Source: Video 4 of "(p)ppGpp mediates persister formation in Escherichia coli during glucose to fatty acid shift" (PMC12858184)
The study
The authors grow E. coli K-12 (wild-type strain NCM3722) in minimal M9 medium with glucose, wash the glucose away, move the cells to a different carbon source together with an antibiotic, and follow what happens to them.

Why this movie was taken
It is one of a set of five time-lapses, one per new carbon source (pyruvate, succinate, malate, fumarate, oleic acid). Going by the file number, this is the fumarate one; nothing printed in the frames confirms it. Cells were placed on a 1% M9 agarose pad containing fumarate and ampicillin, a beta-lactam that inhibits cell wall (peptidoglycan) synthesis, and kept at 37 °C. Single-panel phase-contrast view, 100x oil objective, no fluorescent marker. One image every 5 min for 6 h (73 frames). No clock or scale bar is printed; the yellow strip at the left edge is not explained.

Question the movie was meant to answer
What happens to the shape and integrity of individual cells, if anything, during ampicillin exposure after the shift to fumarate, and when?

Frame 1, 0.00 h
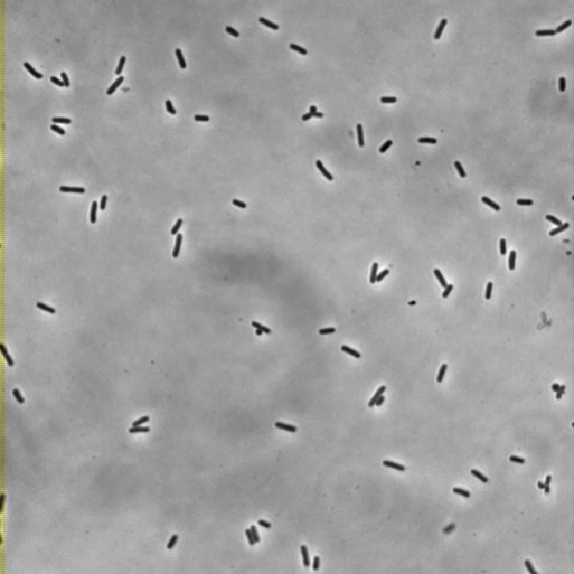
These E. coli have been moved from glucose to fumarate and ampicillin, and a few already show wall damage. Each cell holds its cytoplasm under turgor inside a peptidoglycan sacculus. To grow, hydrolases open this mesh while penicillin-binding proteins (PBPs) insert and cross-link new strands, along the side wall for elongation and at midcell for division. Ampicillin acylates the PBPs and blocks cross-linking. In other work, it kills mainly cells that are actively building wall: cutting and futile synthesis continue without repair, until the membrane bulges through a gap and the cell bursts.

Fumarate should make that demand uncertain. Cells from glucose must induce C4-dicarboxylate uptake (DctA) and reverse carbon flow into gluconeogenesis to make sugar precursors, including those for peptidoglycan. In one study only about 0.1% of cells resumed growth after a glucose-to-fumarate shift, and the rest became dormant and drug-tolerant (PMC4299493), so the movie can test whether these cells grow, and when they become vulnerable.

Most cells are straight, evenly phase-dark rods, indicating dense, retained cytoplasm. Their varied lengths fit mixed cell-cycle stages, and some paired rods may be recent sisters. At least four cells are bent or lobed: one near the field centre has a dark knob near midcell, one above it is three-lobed, and two more lie at right. These are probably bulges formed before imaging began. A few paler bodies may be ghosts. One frame cannot show whether any cell is growing.

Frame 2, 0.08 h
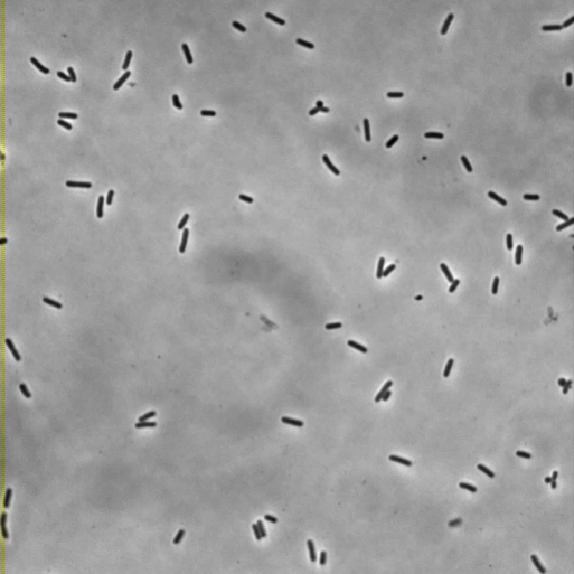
One cell has now lost its integrity. Near the field centre, the rod that carried a small dark knob near midcell has become a pale, ragged ghost within one five-minute interval. Loss of phase darkness means its dense cytoplasm escaped, so this is probably lysis. Because knob and rod faded together, the knob was probably a bulge of that cell, where turgor pushed membrane through a gap in the wall. A midcell site fits damage at a division septum, where wall cutting and synthesis are concentrated, although the site alone cannot prove this.

The other bent or lobed cells keep their dark contents, so they are probably bulging cells that have not yet ruptured. At least some cells were therefore still building wall, perhaps completing division begun on glucose. Most rods remain dark and smooth, so vulnerability is already uneven; five minutes is too short to tell whether they are elongating.

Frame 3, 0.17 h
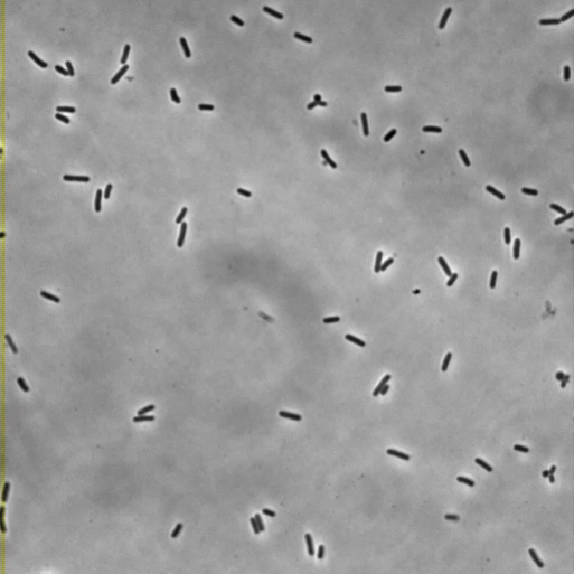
Ampicillin damage is now reaching more cells, still one at a time. A long rod in the upper middle of the field, smooth five minutes ago, has grown a small, paler bulge on its flank near midcell while the rod itself stays dark. Turgor is probably pushing membrane out where septal wall was being cut and rebuilt without cross-links. This second midcell site strengthens the division-septum idea, and the cell's length fits a late cell-cycle stage.

At the left edge, another rod has turned from dark to grey while keeping its shape. It has probably leaked cytoplasm, with its sacculus still holding the outline; no bulge is visible, though a brief one could fall between frames.

Several knobbed cells remain dark, so a bulge can hold cytoplasm for at least ten minutes before any rupture. Most other rods stay straight and dark. About three quarters are already slightly longer than at the start, by a median of 3%, which hints at wall growth but is close to the limit of what these images resolve.

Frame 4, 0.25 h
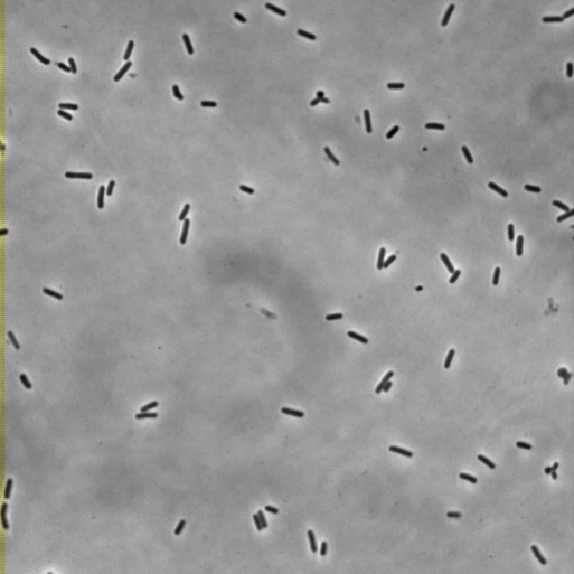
The cell that bulged in the last interval has now probably lysed. Its flank bulge is gone and the remaining rod is slimmer and greyer, yet still rod-shaped. The membrane bleb most likely ruptured and released part of the cytoplasm, while the sacculus, opened only locally, kept the outline. Bulge retraction without rupture is less likely because the rod lost density as well, and its neighbours stayed dark in the same focus.

This cell was smooth at 0.08 h, so its bulge formed and vanished within ten minutes. Other knobbed cells have held theirs throughout, perhaps because their wall gaps are smaller or their turgor is lower. Its end state resembles the grey rod at the left edge, strengthening the idea that a brief bulge there was missed between frames.

Most other rods remain dark and are now elongating: smooth rods are a median of 6% longer than at the start, at constant width. They are therefore still expanding wall in the presence of ampicillin rather than pausing in a full growth arrest, yet only a minority has failed.

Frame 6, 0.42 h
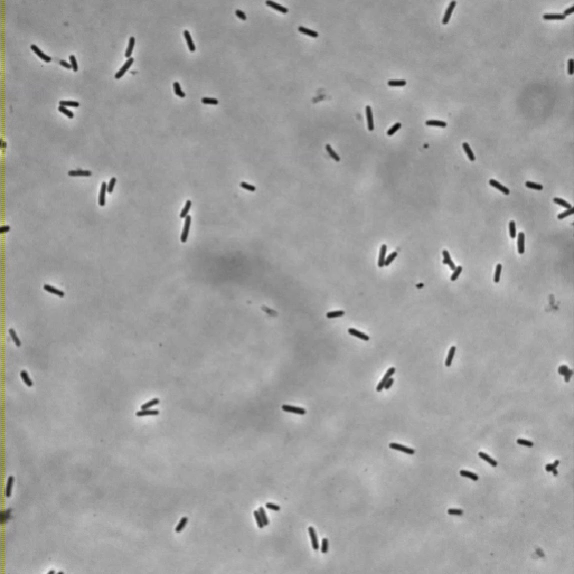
Wall failure is spreading faster: at least four cells lose integrity in these ten minutes, and a fifth has just bulged. The three-lobed cell above the field centre, which had kept its dark knob since the start, stays dark for five more minutes and then becomes a ghost, so a stable bulge delays lysis rather than preventing it.

The long rod at left stays smooth and dark, then turns grey with a small midcell remnant and about 20% less length. Its sacculus probably recoiled as turgor was lost; a brief bleb could have come and gone between frames. This supports the same explanation for the earlier grey rods.

The lower-right rod goes from intact to a misshapen body to a ghost, suggesting broader wall failure, and a left-edge rod also collapses. Right of centre, a rod gains a flank bulge but remains dark.

The survivors keep elongating, by a median of about 4% in these ten minutes and 9% since the start, and nearly all are longer than they were. Ongoing side-wall expansion, as well as septal synthesis, can therefore be feeding the damage.

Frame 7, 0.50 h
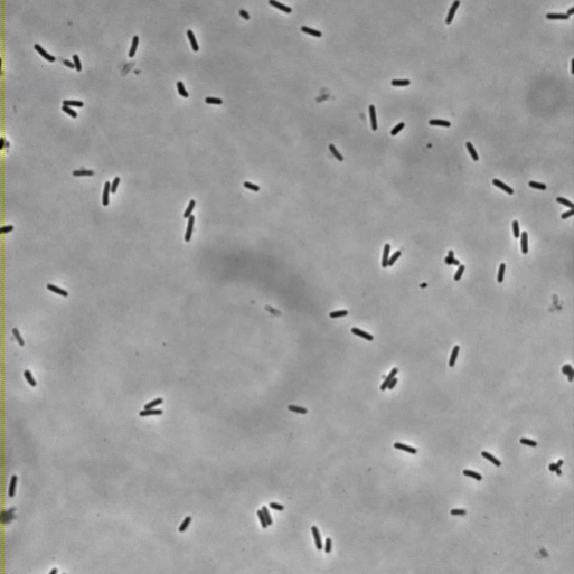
Midcell wall failure is now progressing visibly in one cell. The rod right of centre that had just bulged has inflated its bleb into a large, dark, round knob, and its two halves have folded into a bent shape around it. Turgor is probably driving cytoplasm through a widening gap, and the weakened wall there acts as a hinge. The cell still holds its contents, so this looks like the origin of the three-lobed bodies present since the start.

Two other cells have lost integrity. In the upper-left end-to-end pair, the lower rod goes from smooth and dark to a ragged ghost while its partner stays dark, so even adjoining cells, possibly sisters, differ in timing. Below centre, a long rod turns grey and shortens by about a fifth, again consistent with sacculus recoil after turgor loss; any bleb fell between frames.

Most other rods stay dark and go on lengthening: those still smooth are now a median of 13% longer than half an hour ago, a rate near 0.24 per hour. The older three-lobed cell at lower right still persists.

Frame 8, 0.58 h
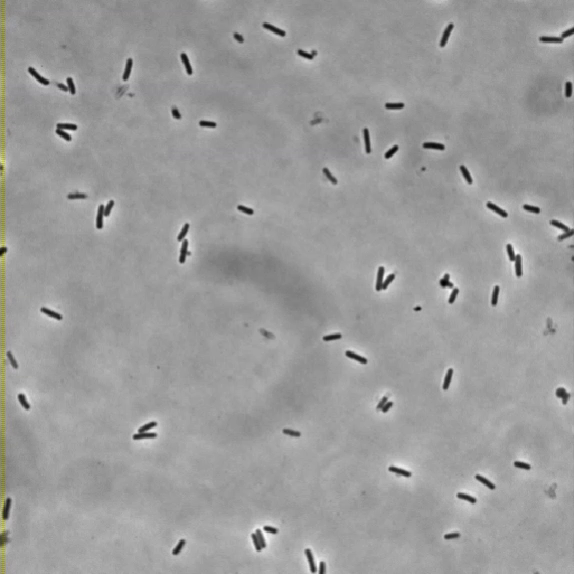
Midcell wall failure is now running through its full course in different cells at once. The three-lobed cell at lower right, which held its cytoplasm for half an hour, has become a pale, lobed ghost. This is a second case where a long-lived bulge ends in lysis, so sealed membrane probably only buys time while turgor persists.

The longer rod of the touching pair right of and below centre already carried a small flank bleb. It is now grey and clearly shorter while its neighbour stays dark, linking a visible bleb to turgor loss and sacculus recoil. A short, bent rod at upper left also contracts by about a third, and the lower-right rod thins and pales without a visible bulge, probably from leakage.

Two smooth rods have newly bulged but remain dark: the lower cell of the end-to-end pair left of centre, near midcell, and a rod near the top, closer to one end. The latter suggests damage need not be septal. The folded cell right of centre retains its dark knob. The remaining smooth rods keep the 10–20% of extra length most have gained since the start, so the cells now failing come from an elongating population.

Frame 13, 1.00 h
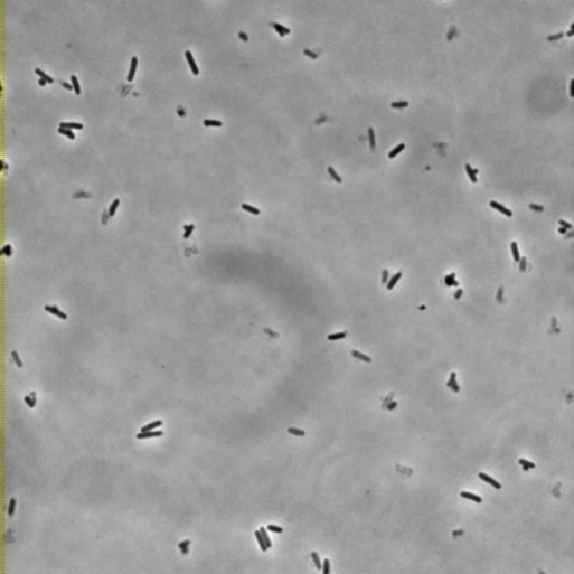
Wall failure has now spread from a minority to a large share of the population, while the remaining smooth rods keep growing. Several still-dark rods have lengthened by roughly 10–20% in 25 minutes, including one near the upper left and the surviving partner of the V-shaped pair right of centre. Their typical rate, about 0.24 per hour, is the same as in the first half hour, so the wave of failure does not follow a fresh start of growth. More likely, continued wall cutting without normal cross-linking has accumulated damage until more cells give way. One short rod above and right of centre is an exception: it hardly lengthened in the first half hour and is now elongating quickly, and it is still smooth.

More than a dozen cells lose density, many in the last five minutes, when several other rods also bulge. The lower-right rod bulges and becomes a ghost within about ten minutes, whereas the bulged lower cell left of centre folds and lasts until the final interval. Its partner has now bulged too. The folded cell right of centre still keeps its dark knob, so sealed membrane can contain cytoplasm for half an hour.

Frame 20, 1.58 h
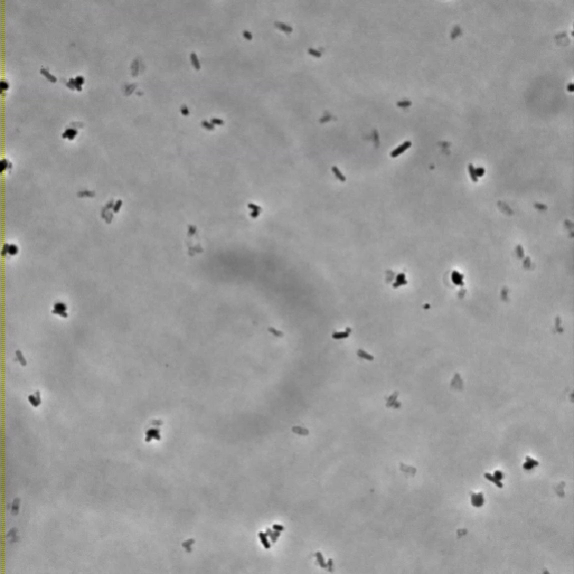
Ampicillin has now broken the wall of almost every remaining intact cell. Only one long rod, above and right of centre, is clearly still smooth and dark. It has lengthened by roughly 15% since 1.00 h, so growth exposes cells to the drug but does not set one common moment of failure.

The other dark rods take different routes. One near the top shortens and greys within five minutes without a visible bleb. Its neighbour bulges and folds by 1.17 h, holds its cytoplasm until 1.50 h, then becomes a ghost. In the lower-right pair, both cells bulge by 1.33 h, one becoming a broad, paler body.

Several bulges have enlarged instead of bursting. The folded cell right of centre has become a compact, dark, rounded body, and another at left carries a large dark sphere. Cytoplasm is probably moving out of the sacculus into membrane-bounded, spheroplast-like bodies. With contents retained for over an hour in the first, lysis is not yet the outcome of every bulge.

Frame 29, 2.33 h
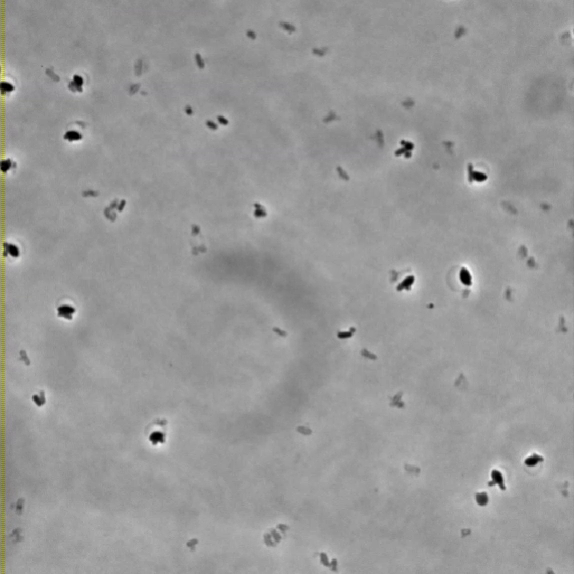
Wall failure has now reached the last smooth rod, while many cells that already bulged are persisting as wall-deficient bodies. That rod, above and right of centre, begins to bulge near one end by 1.67 h. It carries a large dark knob by 2.00 h and several lobes by 2.33 h, yet keeps its cytoplasm. Its membrane is probably escaping through more than one wall gap.

Lysis has slowed: the clearest new case is the cluster at the bottom, where both dark rods become ghosts between 1.83 and 2.00 h. Few vulnerable, still-walled cells remain.

Several surviving bodies, including the folded cell right of centre, now hold dense, lens-shaped cytoplasm against one side of a larger, pale compartment with a thin edge. This is probably an expanded periplasm inside a ballooned outer membrane, as described in other spheroplasts; the edge is separate from the phase halo. Retained cytoplasm shows containment, but not viability.

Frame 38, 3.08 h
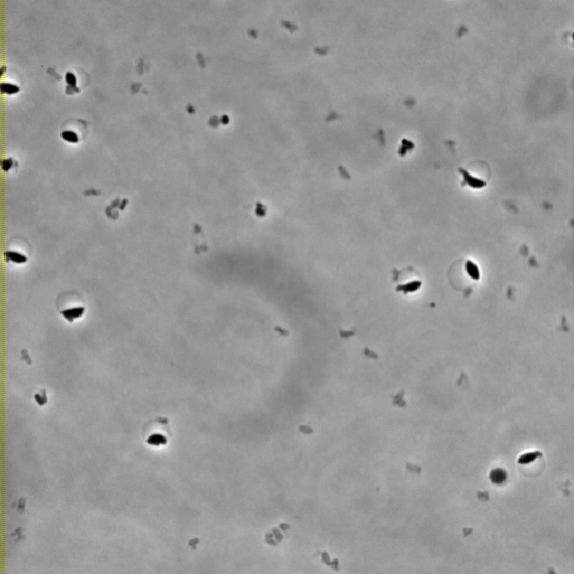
The surviving wall-deficient cells are remodelling and probably still metabolically active, while a few others fail. In several, including the folded cell right of centre, the pale compartment has enlarged, consistent with an expanding periplasm. The dense cytoplasm beside it keeps its contrast, and in several cells it stretches into a longer lens or crescent along the compartment's edge. Continued membrane and cytoplasm synthesis on fumarate could drive this, but osmotic swelling and flattening could also contribute.

The small knobbed rod below and right of centre stays dark until 2.50 h and is grey by 2.58 h, so late lysis remains abrupt. In the lower-right pair, the broad, paler body becomes a ghost by 2.67 h. Its lobed partner becomes a smooth, moderately dark sphere between 2.83 and 3.00 h. Its inner membrane has probably failed, letting cytoplasm mix and dilute within the outer membrane, although simple rounding is possible. One cell of the small upper pair also rounds and pales by 3.08 h. The last rod to bulge remains lobed and dark.

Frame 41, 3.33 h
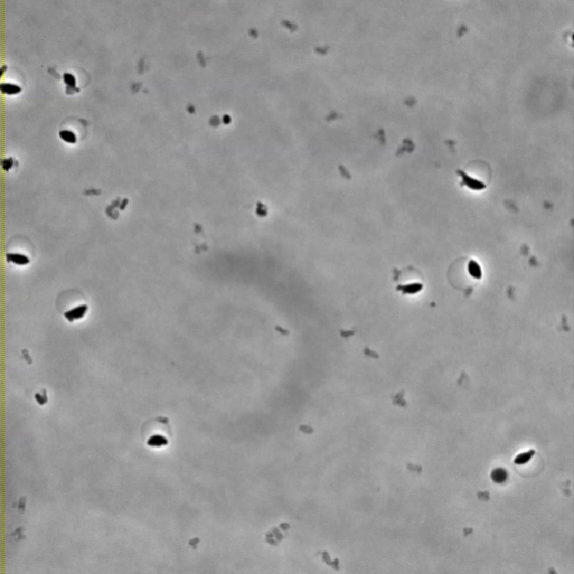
The last cell to bulge, above and right of centre, has now lysed, completing a slow weakening with an abrupt end. It held dense cytoplasm for over an hour after its first bulge, then became a pale ghost between 3.08 and 3.17 h. The inner membrane probably ruptured within those five minutes and released most of the cytoplasm. The ghost keeps its lobes, so residual wall and outer membrane probably hold the shape without turgor.

The bodies with a large pale compartment all survive this interval. An expanded periplasm may ease strain on the inner membrane, but the compact dark member of the small upper pair also persists without a visible compartment, so this is only a guess. Their cytoplasm still reshapes: at left, the flat-sided lens becomes thicker and tilts, while compartment sizes barely change. This shows a deformable, contained cytoplasm, but no clear growth. The smooth sphere at lower right also persists, so its diluted-looking state is stable.

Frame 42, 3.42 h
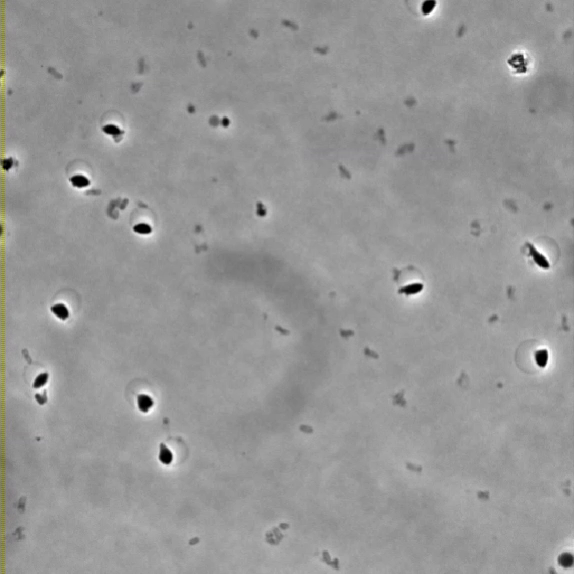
The wall-deficient cells have been displaced together by an outside movement, and they tolerate it: their retained cytoplasm and ballooned envelopes come through intact. At right, two lens-bearing bodies and the smooth sphere shift toward the lower right by nearly the same distance, about six rod lengths. Three bodies at left make the same move, others at left go part of the way, and more enter at the field edges. Almost all ghosts stay exactly in place, so this is not a stage shift, and the shared direction rules out swimming.

So uniform a shift across the field could come from the agarose pad slipping against the coverslip, with swollen bodies held by the pad and flat ghosts stuck to the glass. Moving liquid could also do it, if the swollen bodies had lost most of their contact. One compartment-bearing body right of centre and the small upper pair keep their places, so adhesion varies.

Identities at left are now inferred from spacing, and no lysis can be established. Some lenses look blockier, perhaps from reorientation or shear, so these shape changes say little about growth. Surviving the movement shows mechanical integrity, not viability.

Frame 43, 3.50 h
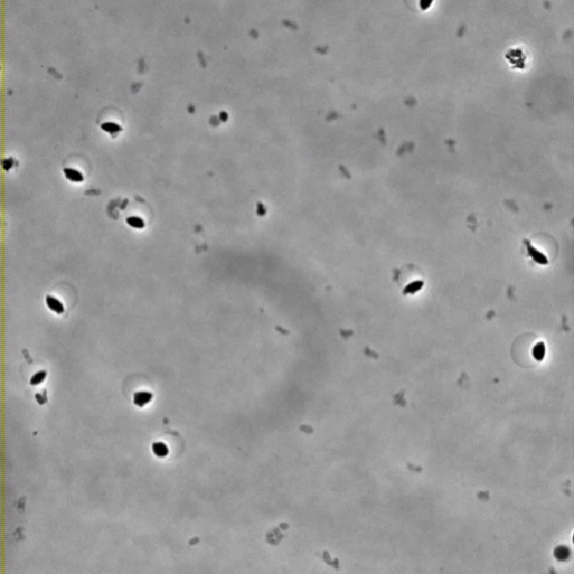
The wall-deficient cells are still being moved passively, now slightly back the way they came, and every one that can be followed keeps its cytoplasm. The lens-bearing bodies at left and right, and the smooth sphere, drift together toward the upper left, recovering only about 3–8% of the last shift, while ghosts stay fixed. A small reversal shared by cells and debris fits the pad or liquid settling after the disturbance, not swimming. The dark member of the small upper pair swings around its fixed pale partner, so it is tethered rather than firmly anchored.

Several cytoplasmic masses change outline within five minutes: one at left goes from wedge-shaped to a longer lens, another broadens along its compartment, and the pear-shaped one becomes compact. Their darkness and the compartment sizes hardly change, so this is probably rotation or soft deformation of wall-free cytoplasm, not growth. No new lysis is visible, which suggests these envelopes tolerate repeated movement.

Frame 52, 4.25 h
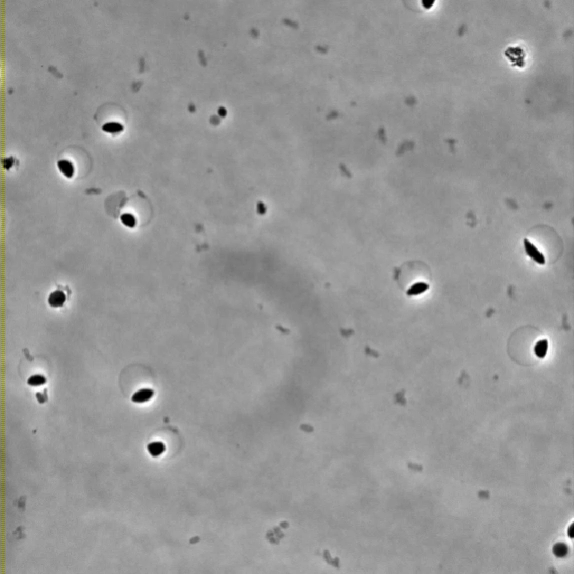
The wall-deficient cells are still swelling their periplasm, and one has now probably lost its outer membrane while keeping its cytoplasm. At left, a lens-bearing body is stable until 3.83 h. By 3.92 h its pale compartment is gone, ragged fragments cling to one side, and the lens has become a somewhat paler, mottled sphere that then persists. The change is therefore complete within five minutes. The ballooned outer membrane probably burst, and the cytoplasm rounded up, perhaps taking in some water. The stretched outer membrane therefore probably moulds the lens shape, so the elongation at 3.08 h is weaker evidence for growth. The smooth sphere at lower right may also have rounded this way, rather than by inner-membrane failure.

Elsewhere, compartments widen by roughly 10–25%, and one becomes clear around the small lens at lower left. The cytoplasm enlarges much less but its edges smooth, consistent with rising envelope tension. Beside one left-hand compartment, a ghost's crescent disperses into an even, pale body between 4.17 and 4.25 h, probably as its remaining internal barrier fails.

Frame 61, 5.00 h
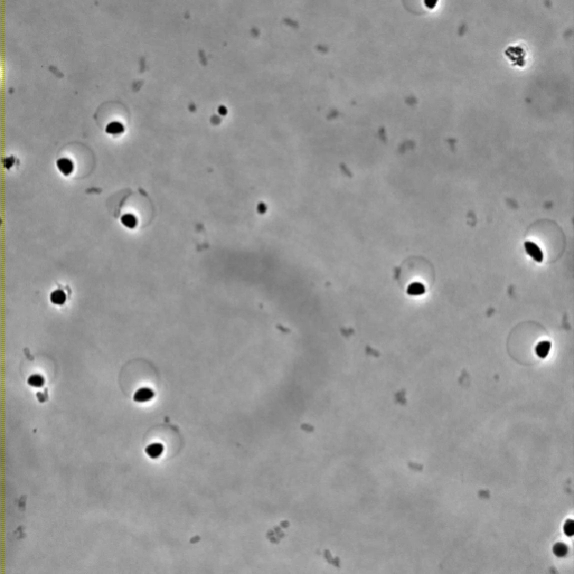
The wall-deficient cells are slowly rounding their cytoplasm while still swelling their periplasm, and none that stays in view lyses in these 45 minutes. Right of centre, the tilted wedge becomes a half-moon, mostly by 4.67 h. The long lens at upper right shortens by roughly a fifth and thickens, and the upper-left lens does the same. Several compartments meanwhile widen by about 5–20%. The cytoplasm is probably losing attachment to the envelope or regaining volume under surface tension; shape alone cannot establish growth. If outer-membrane tension moulded the lenses, it did not keep stretching them, so that idea needs qualifying.

The sphere that lost its compartment becomes slightly smaller, darker and more even. Its earlier paleness was therefore at least partly reversible, perhaps water uptake then loss, although a change in its height is possible. It has retained an intact inner membrane, probably. The ghost beside the left-hand compartment now shows a thin crescent again, so its earlier dispersal was not clear evidence of final barrier failure.

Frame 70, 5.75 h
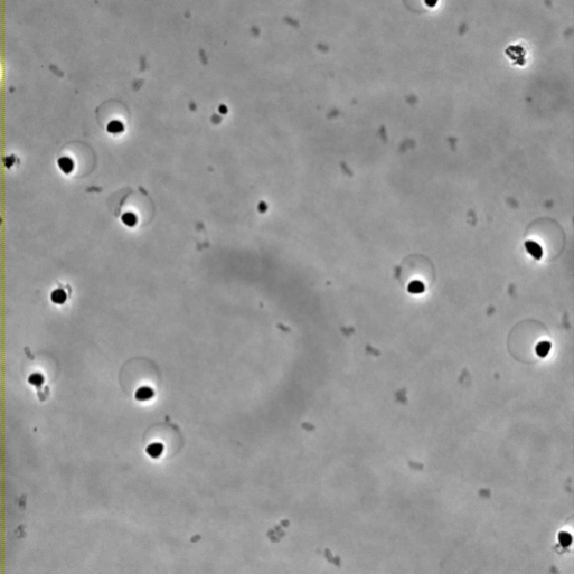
The wall-deficient cells have mostly settled into a steady state, but two have now failed, both between 5.42 and 5.50 h. In the close pair at the lower-right edge, the moderately dark smooth sphere is intact at 5.42 h, is a larger, paler body at 5.50 h and has gone by 5.58 h. Its dense neighbour has moved into that place, with ragged fragments on one side. The sphere's membrane probably gave way, and its collapsing envelope stuck to the neighbour and pulled it across. The fragments could instead be the neighbour's own outer membrane, which was partly out of view. If this is the sphere followed since 3.00 h, its stability was only temporary.

At lower left, the small V-shaped cell just below a compartment-bearing body, which had kept part of its density for hours, fades to a pale ghost. Very late lysis is therefore still abrupt.

Elsewhere, pale compartments barely widen, so periplasmic swelling has probably neared a balance between osmotic entry and envelope tension. The half-moon right of centre rounds a little more, and the upper-right lens becomes blockier. No body clearly grows or divides, so these cells are contained without evidence of recovery.

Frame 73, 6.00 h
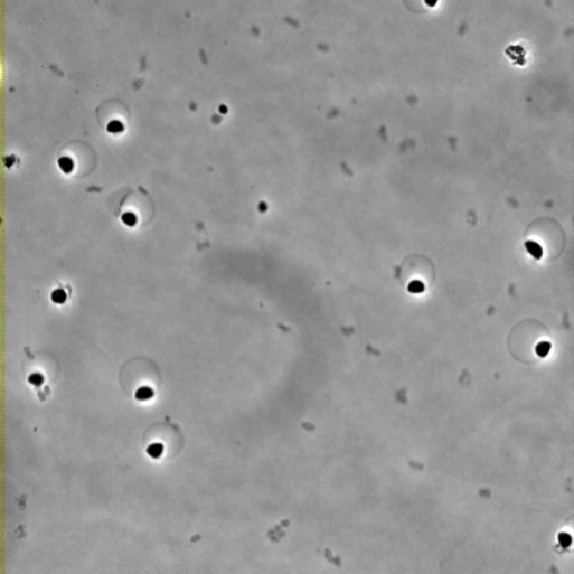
The wall-deficient cells end the movie at a standstill: over these 15 minutes no body visibly lyses, grows or divides. Their lenses and half-moons keep their shape and phase darkness, and the pale compartments keep their width, which supports a balance between osmotic entry and envelope tension. The left-hand sphere that lost its compartment also stays dark, so its inner membrane probably remains sealed without that outer support.

No smooth, intact rod remains in view. The cells therefore reached two outcomes: collapsed ghosts, mostly formed within the first two hours, and about a dozen bodies that still hold dense cytoplasm. Wall growth that was already under way in the first half hour, not one that resumed after a visible lag, probably exposed most cells to the drug, while slower membrane escape let some avoid immediate lysis. Whether the survivors are metabolically active, dormant or dead cannot be read from phase contrast; removing the drug and watching for regrowth would test it.

